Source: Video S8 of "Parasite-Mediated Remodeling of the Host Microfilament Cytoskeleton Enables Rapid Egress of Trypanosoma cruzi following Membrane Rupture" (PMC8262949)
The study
The authors infect cultured cells with T. cruzi, a protozoan parasite that multiplies inside host cells as amastigotes and then turns into motile trypomastigotes. They use live confocal imaging, electron microscopy and actin staining to study how parasites leave the host cell.

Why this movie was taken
It shows a confluent monolayer of Vero cells (African green monkey epithelial cells; G strain parasites appear to be used for Vero cells) late in infection, at high magnification, to compare with earlier work on crowded cultures. The panels are not labelled; from the paper they should be, left to right, transmitted light (DIC), CMFDA (green, a dye held in the cytosol while the plasma membrane is intact) and propidium iodide (red, stains nucleic acids where the membrane is permeable). Scale bar 15 µm. A clock is printed, but it reads 21.633 s in the first frame and zero in the last, so the total duration is unsure; the frame interval is not stated for this movie.

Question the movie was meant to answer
In a tightly packed monolayer, what happens over time to an infected cell, its parasites and the two membrane-integrity dyes?

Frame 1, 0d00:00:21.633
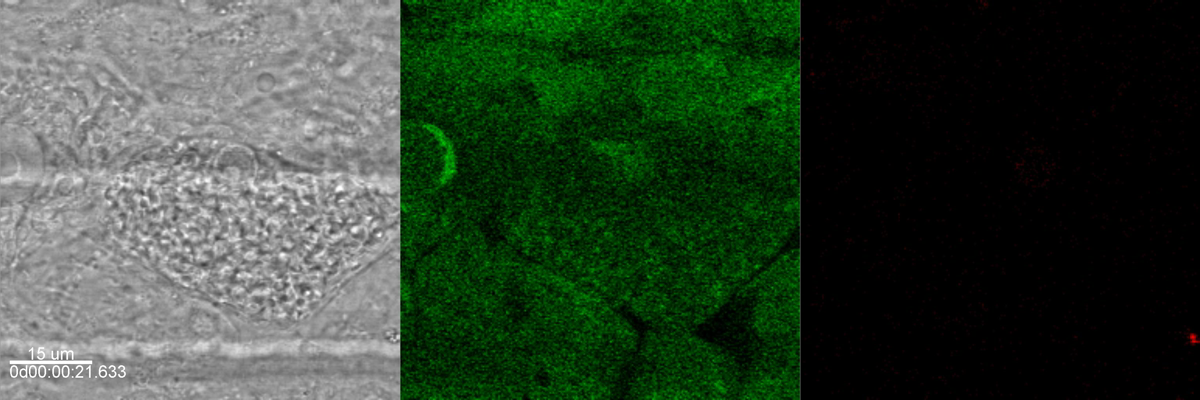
A single Vero cell, late in infection, has become a sac of *Trypanosoma cruzi*: closely packed parasite bodies fill its spindle-to-diamond-shaped outline, roughly 50 µm long, while its neighbours press against it on most sides. Amastigotes are known to divide free in the host cytosol, then differentiate into flagellated trypomastigotes that must cross the host plasma membrane to spread. Individual shapes are too crowded here to stage the parasites with confidence.

The two dyes ask whether that membrane is still a barrier. CMFDA is trapped in intact cytosol, whereas propidium iodide enters only leaky cells and brightens on nucleic acids, so a breach should lower one and raise the other, in host or parasites separately.

For now the barrier looks largely held. The infected cell keeps CMFDA at about its neighbours' level, with darker seams and gaps marking the cell borders, and its parasites show no clear propidium iodide. The exception is a round body 7–8 µm across at the cell's upper edge, which carries very faint propidium iodide and overlaps a slightly CMFDA-richer patch. It is probably the host nucleus, displaced by parasites and perhaps shrunken, though a bleb is possible. The trace is only about 2% of full brightness, but the neighbouring cells lack it, so it could mark a slight early leak in this cell.

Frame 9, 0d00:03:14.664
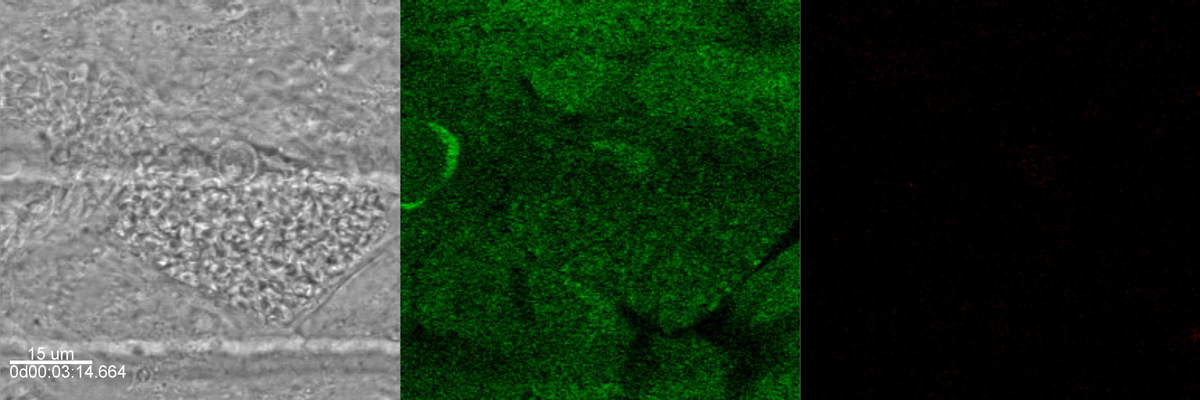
The infected Vero cell is still holding its parasites behind a largely intact membrane, while the crowd inside keeps rearranging. Its packed parasite texture differs from one time point to the next, so the bodies are moving within tens of seconds, although small focus shifts add to this. Curved and elongated profiles now stand out, which would fit differentiating, flagellated parasites. Beating flagella probably stir the crowd, but I cannot resolve any flagella or follow individual parasites.

Motion alone has not opened the cell. Over about three minutes CMFDA shows no sustained loss, the outline stays broadly the same, and no parasites are seen streaming out. Propidium iodide on the round body stays barely detectable, so the suspected early leak is not progressing.

The earlier note treated this as one infected cell, but similar granular and streaked texture beside its upper left suggests a neighbour also carries parasites. The changing visibility of CMFDA rims and intercellular gaps is probably focus drift, not membrane opening.

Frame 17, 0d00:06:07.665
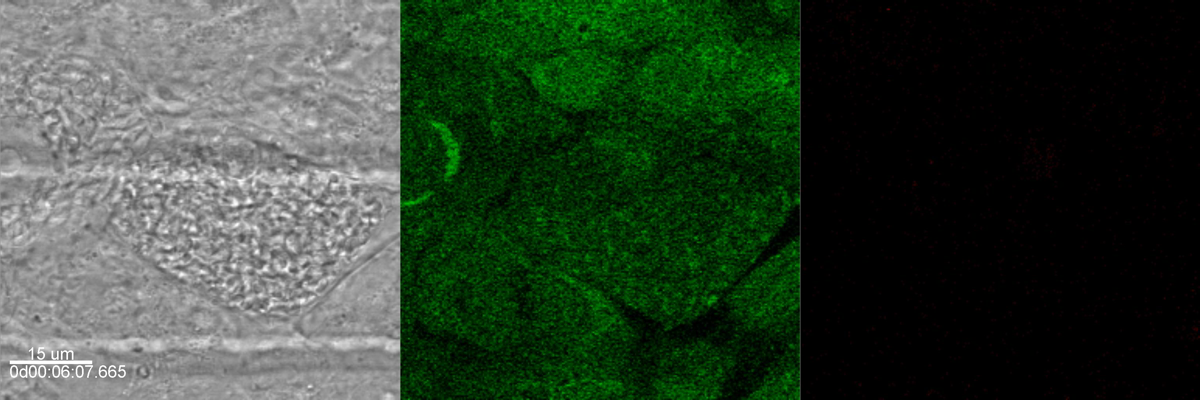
The infected Vero cell remains a sealed, crowded compartment, and its parasites keep shifting without getting out. The packed bodies form a new pattern from one time point to the next, yet the outline holds apart from slight rounding of the lower tip, which is within focus drift. CMFDA stays at a similar level, so the cytosol is not draining. The parasites remain free of visible propidium iodide, and the neighbours' surfaces stay clear of moving bodies.

The round body's propidium iodide trace is still flat after about six minutes. A substantial breach would be expected to stain a nucleus strongly within minutes, so this is not a worsening leak. Neighbouring cells also show CMFDA-richer ovals, probably nuclei, which supports reading this body as a small host nucleus. Those ovals carry at least as much CMFDA but almost no propidium iodide, so the trace is not spill-over from CMFDA. Very slow or brief earlier dye entry into this one cell is more likely.

The upper-left neighbour now shows looping, elongated profiles, strengthening the case that it too carries parasites, perhaps differentiating ones. The CMFDA-rich crescent at its margin persists unchanged, possibly cytoplasm squeezed around a rounded body or vacuole.

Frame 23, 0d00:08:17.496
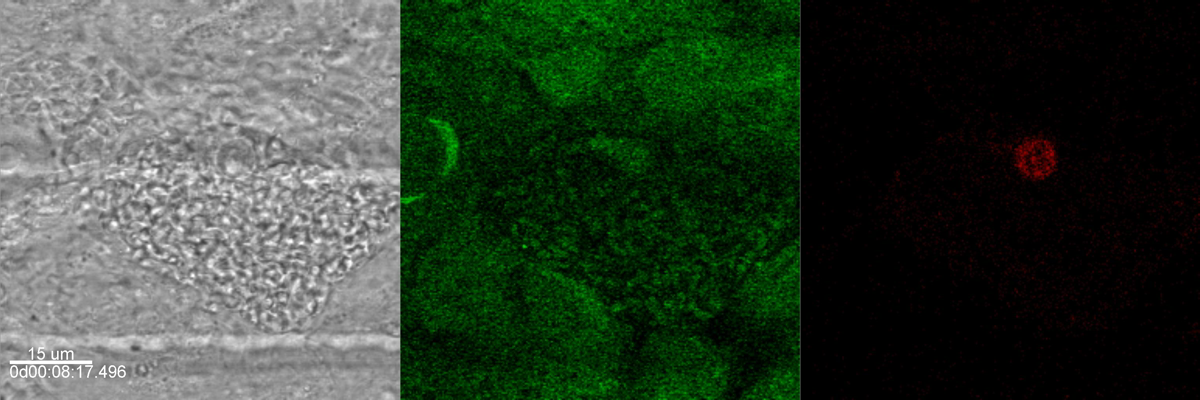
The infected Vero cell's plasma membrane has now failed as a barrier, quite abruptly. CMFDA and the outline held until about 7:12; by 7:34 the cytosol was losing CMFDA and the packed parasites were bulging past the old lower border into the gap between cells. By 8:17 they had also spread a few micrometres past the cell's left corner, and CMFDA had fallen from about level with a neighbour to roughly four-fifths of it. Propidium iodide on the round body had only about doubled at 7:34, but was bright by 7:56 and brighter at 8:17. This strongly supports the body being the small host nucleus, and sudden rupture rather than a gradually worsening leak. Some CMFDA remains beside it, probably bound to protein.

The parasites themselves seem intact: curved, CMFDA-retaining profiles stand out against the drained cytosol, and none stains distinctly with propidium iodide. The very faint haze across the cell may be dye on host RNA. Neighbours keep their CMFDA, so the damage is confined to this cell. Parasite crowding and movement may have helped tear a weakened membrane, but this movie cannot show the cause. The crowd stays clumped, with no mass dispersal. A faint wavy body over the upper neighbours at 8:17 could be a first escapee, but is not certain.

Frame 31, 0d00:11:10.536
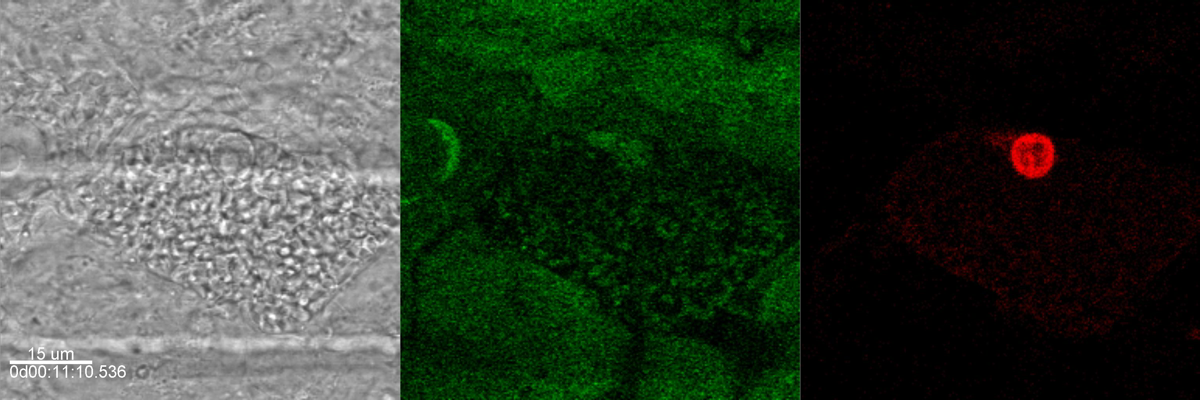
The ruptured Vero cell is filling with propidium iodide and still holds most of its parasites, but a few are now probably getting out. At 8:39 and again at 9:22 a curved, slender body lies over the lower-left neighbour, where none was seen before rupture. From 9:22 CMFDA-retaining profiles also enter the dark gap beside the lower tip, and at 10:27 another body appears beyond the cells below. Bodies also flicker over the upper neighbours. Each is gone or reshaped by the next time point, as swimming parasites would be. Their sudden appearance points to this cell as the source, although the infected neighbour or the medium cannot be excluded.

The main crowd keeps rearranging inside the ghost without thinning, so this is a trickle rather than an exodus. The opening may be too small, or the neighbours and residual host cortex may confine them.

The host nucleus brightens fast until about 10:06 and then more slowly, without reaching the display ceiling, as its binding sites fill. Its bright rim and darker patches probably reflect uneven chromatin. A propidium iodide haze now traces the whole cell and stops sharply at its border, with a stronger patch beside the nucleus. That fits retained host RNA, as freely diffusing dye would not respect that edge. It lies between the parasites' CMFDA profiles, so most parasites look intact.

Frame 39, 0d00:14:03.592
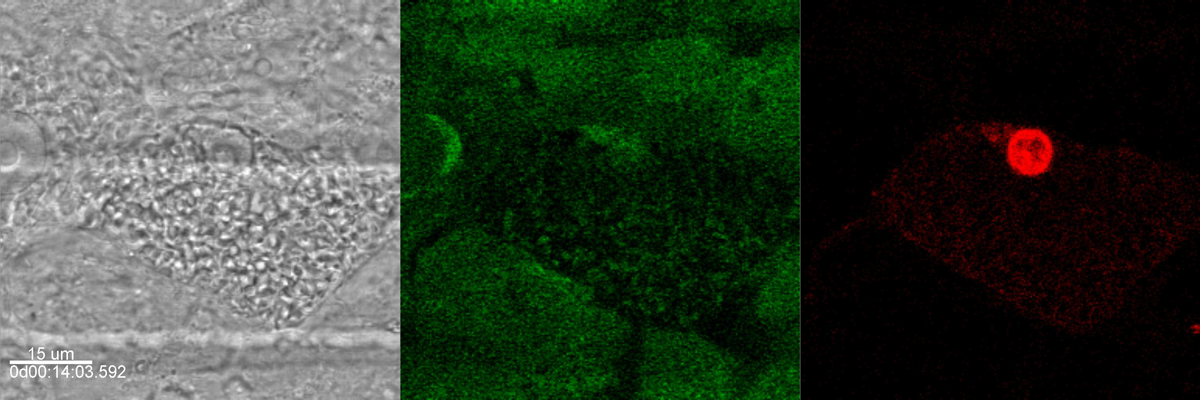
The dead Vero cell has become a leaky ghost that still encloses most of its parasites almost seven minutes after rupture, while single ones keep appearing outside. Slender bodies lie across the gap beside the lower tip at 11:53 and 12:37, a CMFDA-retaining profile is there at 13:20, and several curved bodies cross the cells below from 13:42 to 14:03. Those keep moving and change shape, so they are probably living escapees.

The remnant is still taking up dye. Its nucleus gains another 15% or so in propidium iodide, far more slowly than before, and keeps about the same size. The cytoplasmic haze rises by about a third and now outlines a thin process at the cell's left corner. The ghost therefore probably keeps its attachments and cortex, even though its membrane no longer excludes dye.

Inside, the packed parasites rearrange without thinning out, so permeabilization and bulk escape are clearly separate steps here. Most propidium iodide specks appear once and vanish, perhaps a few permeable parasites or nucleic acid debris stirred through the focal plane. One at the ghost's upper corner recurs from about 12:37 and is probably fixed there. The parasites' CMFDA profiles look less distinct by 14:03, but this could be focus or bleaching rather than leakage. The neighbours still hold CMFDA and exclude propidium iodide.

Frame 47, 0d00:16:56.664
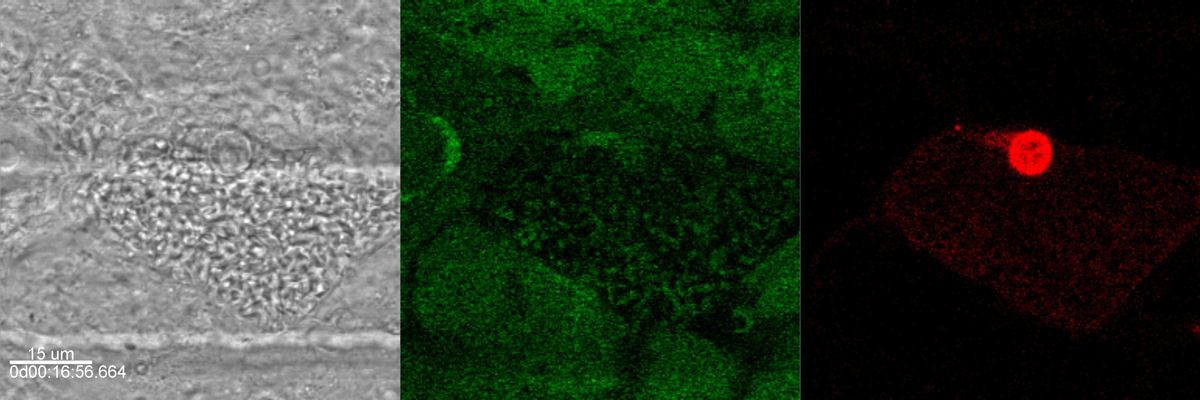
The leaky Vero ghost still holds most of its parasites almost ten minutes after rupture, so losing the barrier has not led to rapid emptying, but the trickle outside continues. Curved bodies cross the cells below at 14:25 and 14:47. Two thin CMFDA-retaining profiles lie beyond the haze border at 16:13, in the gap beside the lower tip, with matching slender bodies in transmitted light. A looped one is there at 16:56. Repeated sightings with intact CMFDA make escape of single parasites likely, though no one body is followed across the border.

Host nuclear propidium iodide creeps up by another 10–15% and flattens by about 16:00, and the haze does much the same within an unchanged border. Dye binding is therefore close to complete, or the display near its limit, and the remnant is neither collapsing nor dispersing.

The parasites inside keep shifting, and their curved CMFDA-retaining profiles are clear again by 16:56. This argues that their blurring at 14:03 was a focus effect, not leakage, and that most still have intact membranes.

Unlike the fleeting specks, the propidium iodide point at the ghost's upper corner has stayed put and brightened. It is probably tethered nucleic acid debris or one immobile, permeable parasite. The infected neighbour still excludes propidium iodide.

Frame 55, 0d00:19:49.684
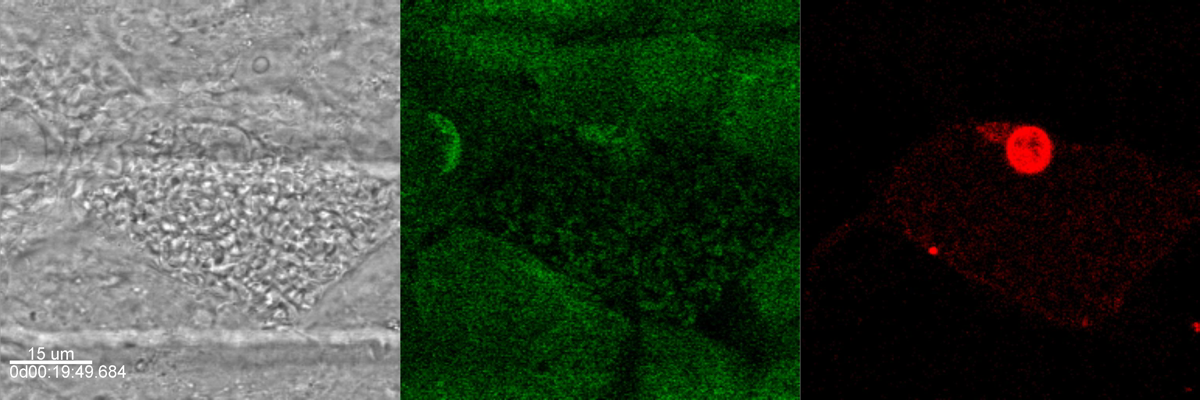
The Vero ghost keeps most of its parasites corralled more than twelve minutes after rupture, while single ones still leak out around it. The crowd forms a new pattern at each time point within the same borders, which argues that many are alive and moving. The gap beside the lower tip is not empty: a CMFDA-retaining profile remains there at 17:18, curved ones at 17:40, and others at 18:23 and 19:28. Curved bodies also cross the cells below at 17:18, 18:23, 19:06 and 19:28. These are probably free parasites moving over or between the neighbours, although their exit point is not seen.

A propidium iodide point a little over 1 µm across now sits on the ghost's lower-left border, bright from 19:28 and still there at 19:49. That size would fit the nucleus of one permeable parasite, but nucleic acid debris stuck to the cortex is equally possible. Weaker points come and go elsewhere, including at the lower tip.

The host nucleus is now steady in propidium iodide. At 19:49 the haze drops by about a tenth, the parasite CMFDA profiles blur and the upper-corner point dims, all together, so a focus shift is likelier than RNA loss or parasite leakage. Neighbours remain sealed.

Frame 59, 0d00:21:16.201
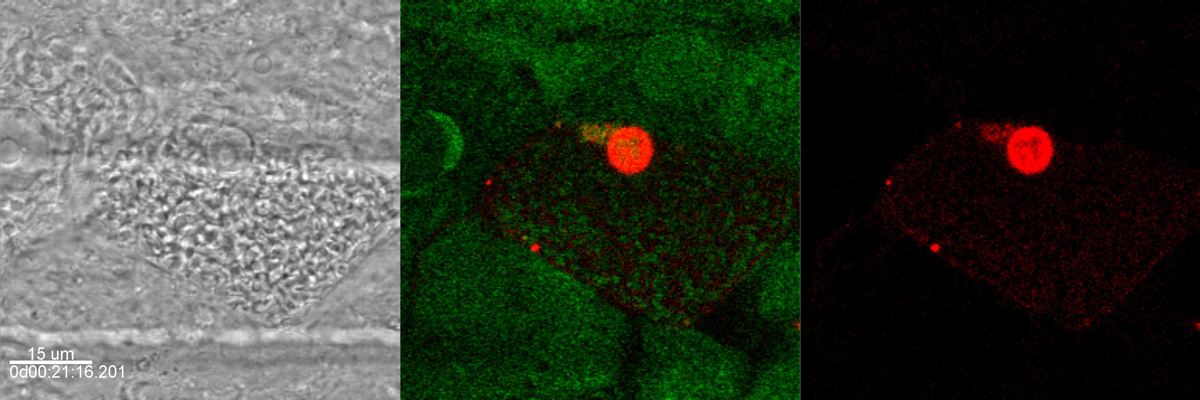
The Vero ghost still confines most of its parasites almost fourteen minutes after rupture, with only single bodies seen outside. The crowd forms a new pattern at each time point inside unchanged borders and has not visibly thinned, so many parasites are probably still motile. Curved bodies still appear beyond the ghost over the cells below, at 20:11 and 20:54, so the slow loss continues without becoming a mass outflow.

From 20:54 the CMFDA panel also displays propidium iodide, so the dye overlap appearing there is a display change, not sudden leakage. It is informative, though: the parasites' CMFDA-retaining profiles lack matching propidium iodide, which supports intact parasite membranes. The patch beside the host nucleus carries both dyes, as expected for dense residual cytoplasm holding protein-bound CMFDA and RNA.

Stationary propidium iodide points now mark the ghost's edge. The lower-left one persists, another has held at the left corner since 20:32, and the upper-corner point has brightened again, confirming that its dimming at 19:49 was focus. Fixed positions beside a moving crowd favour debris or dead parasites stuck to the cortex. Neighbours, including the infected one, still exclude propidium iodide.

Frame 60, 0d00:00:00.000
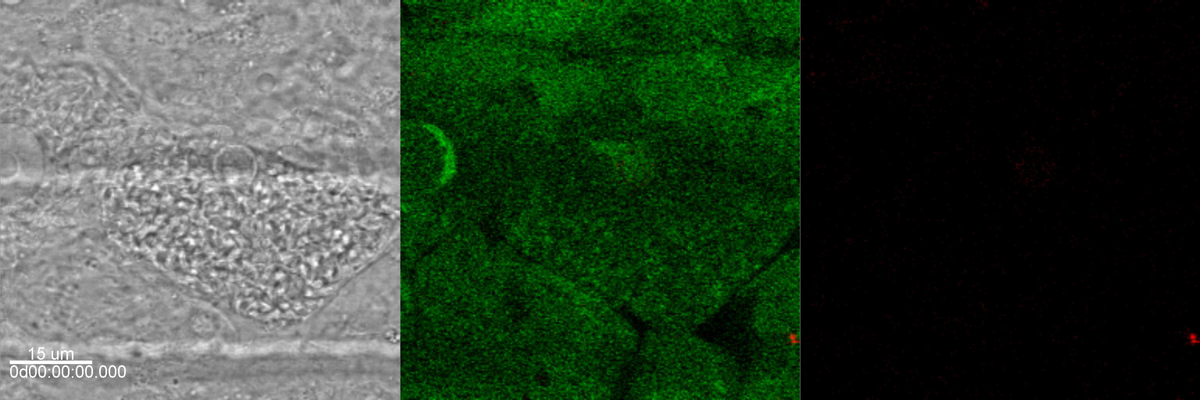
The infected Vero cell has not healed here. The clock has returned to zero, so the transmitted-light view is the starting state, about 22 s before the first note, placed out of order. True recovery would need CMFDA to refill the drained cytosol and bound propidium iodide to leave the nucleus within one step, which is not plausible. Both dye images repeat those shown at 21.6 s, so they add no independent time point.

As a baseline, it sharpens the comparison. The parasites are already densely packed, so crowding preceded rupture by at least seven minutes. In the repeated dye images the host cytosol holds CMFDA like its neighbours and the host nucleus shows only a trace of propidium iodide, while a stained speck near the right-hand neighbour shows the dye was already present and detectable. The cytoplasmic haze and edge points are absent, so they appeared later. The CMFDA-rich patch beside the nucleus is already there, supporting pre-existing dense cytoplasm. The gap beside the lower tip holds no CMFDA-retaining profiles, which supports those seen later being newly released parasites.

Together, the movie shows sudden permeabilization after 7:12, then a trickle of probable escapees while most parasites are still confined at 21:16. Bulk escape remains unseen.

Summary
*T. cruzi* multiplies in the host cytosol and must get past the host plasma membrane to spread. Here a Vero cell packed with shifting parasites stayed sealed until about 7:12: it held CMFDA and its nucleus carried only a trace of propidium iodide. By 7:34 its membrane had failed. CMFDA drained and parasites bulged past the old border; propidium iodide then lit the host nucleus by 7:56, rose fast until about 10:06 and slowly until about 16:00. A weaker haze, probably dye on retained host RNA, filled the cell to a sharp edge.

From 8:39 curved bodies, probably single escaped parasites, appeared over neighbours and in the gap beside the ghost, where they were rare or absent before rupture. Yet the leaky ghost still held most of its rearranging parasites at 21:16, almost fourteen minutes later. Most kept CMFDA without distinct propidium iodide, so they were probably intact and alive. Neighbours, including one probably infected, stayed sealed. What opened the membrane is not visible; parasite motility, host cytoskeletal breakdown or host cell death could each contribute, and *T. cruzi* exit is thought to have several causes (PMC13228002). The closing zero-clock frame is the starting state out of order, and its fluorescence repeats the 21.6 s image.

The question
Largely answered. In this packed monolayer the infected host cell loses its barrier abruptly: CMFDA and outline hold at 6:07 and until about 7:12, CMFDA falls by 7:34, and nuclear propidium iodide is bright from 7:56. CMFDA drops to about two-thirds of a neighbour's level by 9:22. At 14:03 and 19:49 the host is plainly permeable, while most parasites keep CMFDA profiles and remain within the old cell borders. That sequence of dye changes is clear.

Release begins within about a minute or two of rupture but stays a trickle. Bodies in the gap at 9:22, 13:20, 16:13, 16:56, 17:40 and 19:28, and others over neighbours, are best read as escapees, but no body is followed across the border and the infected neighbour or medium could supply some. With one cell, no visible flagella and no later frames, the movie cannot establish the cause of rupture, parasite stage or eventual emptying.

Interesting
1. Permeabilization released only a trickle for almost fourteen minutes. The contrast is striking: in the same study, parasites from an isolated Vero cell (Video S3) scatter within about a minute of the first breach, and a HeLa cell in a crowded layer (Video S7) empties almost completely in about a minute. Crowding alone may therefore not explain it; residual cortex, a small opening or less mature parasites could. I am confident of the delay, unsure why. Test: image membrane and F-actin in three dimensions with a stage marker, compare sparse and crowded cultures, and cut the ghost or neighbouring cells with a laser.

2. The host nucleus was round and only about 7–8 µm across before rupture, seemingly smaller than neighbouring nuclei, and alone carried a trace of propidium iodide. Parasite compression or early chromatin condensation could explain its size, and a slight or brief earlier leak the trace. Moderately sure of the observations, unsure of the causes. Test: follow nuclear volume with labelled histone from early infection, alongside caspase reporters and parasite load, and add propidium iodide at different times before rupture.

3. Propidium iodide haze stopped at the ghost's border and lay between the parasites, with a stronger patch beside the nucleus that also kept CMFDA. Host ribosomes, perhaps on compacted endoplasmic reticulum, may stay anchored after lysis. Retained RNA is likely, its location a guess. Test: RNase after rupture, with ER and ribosome markers.

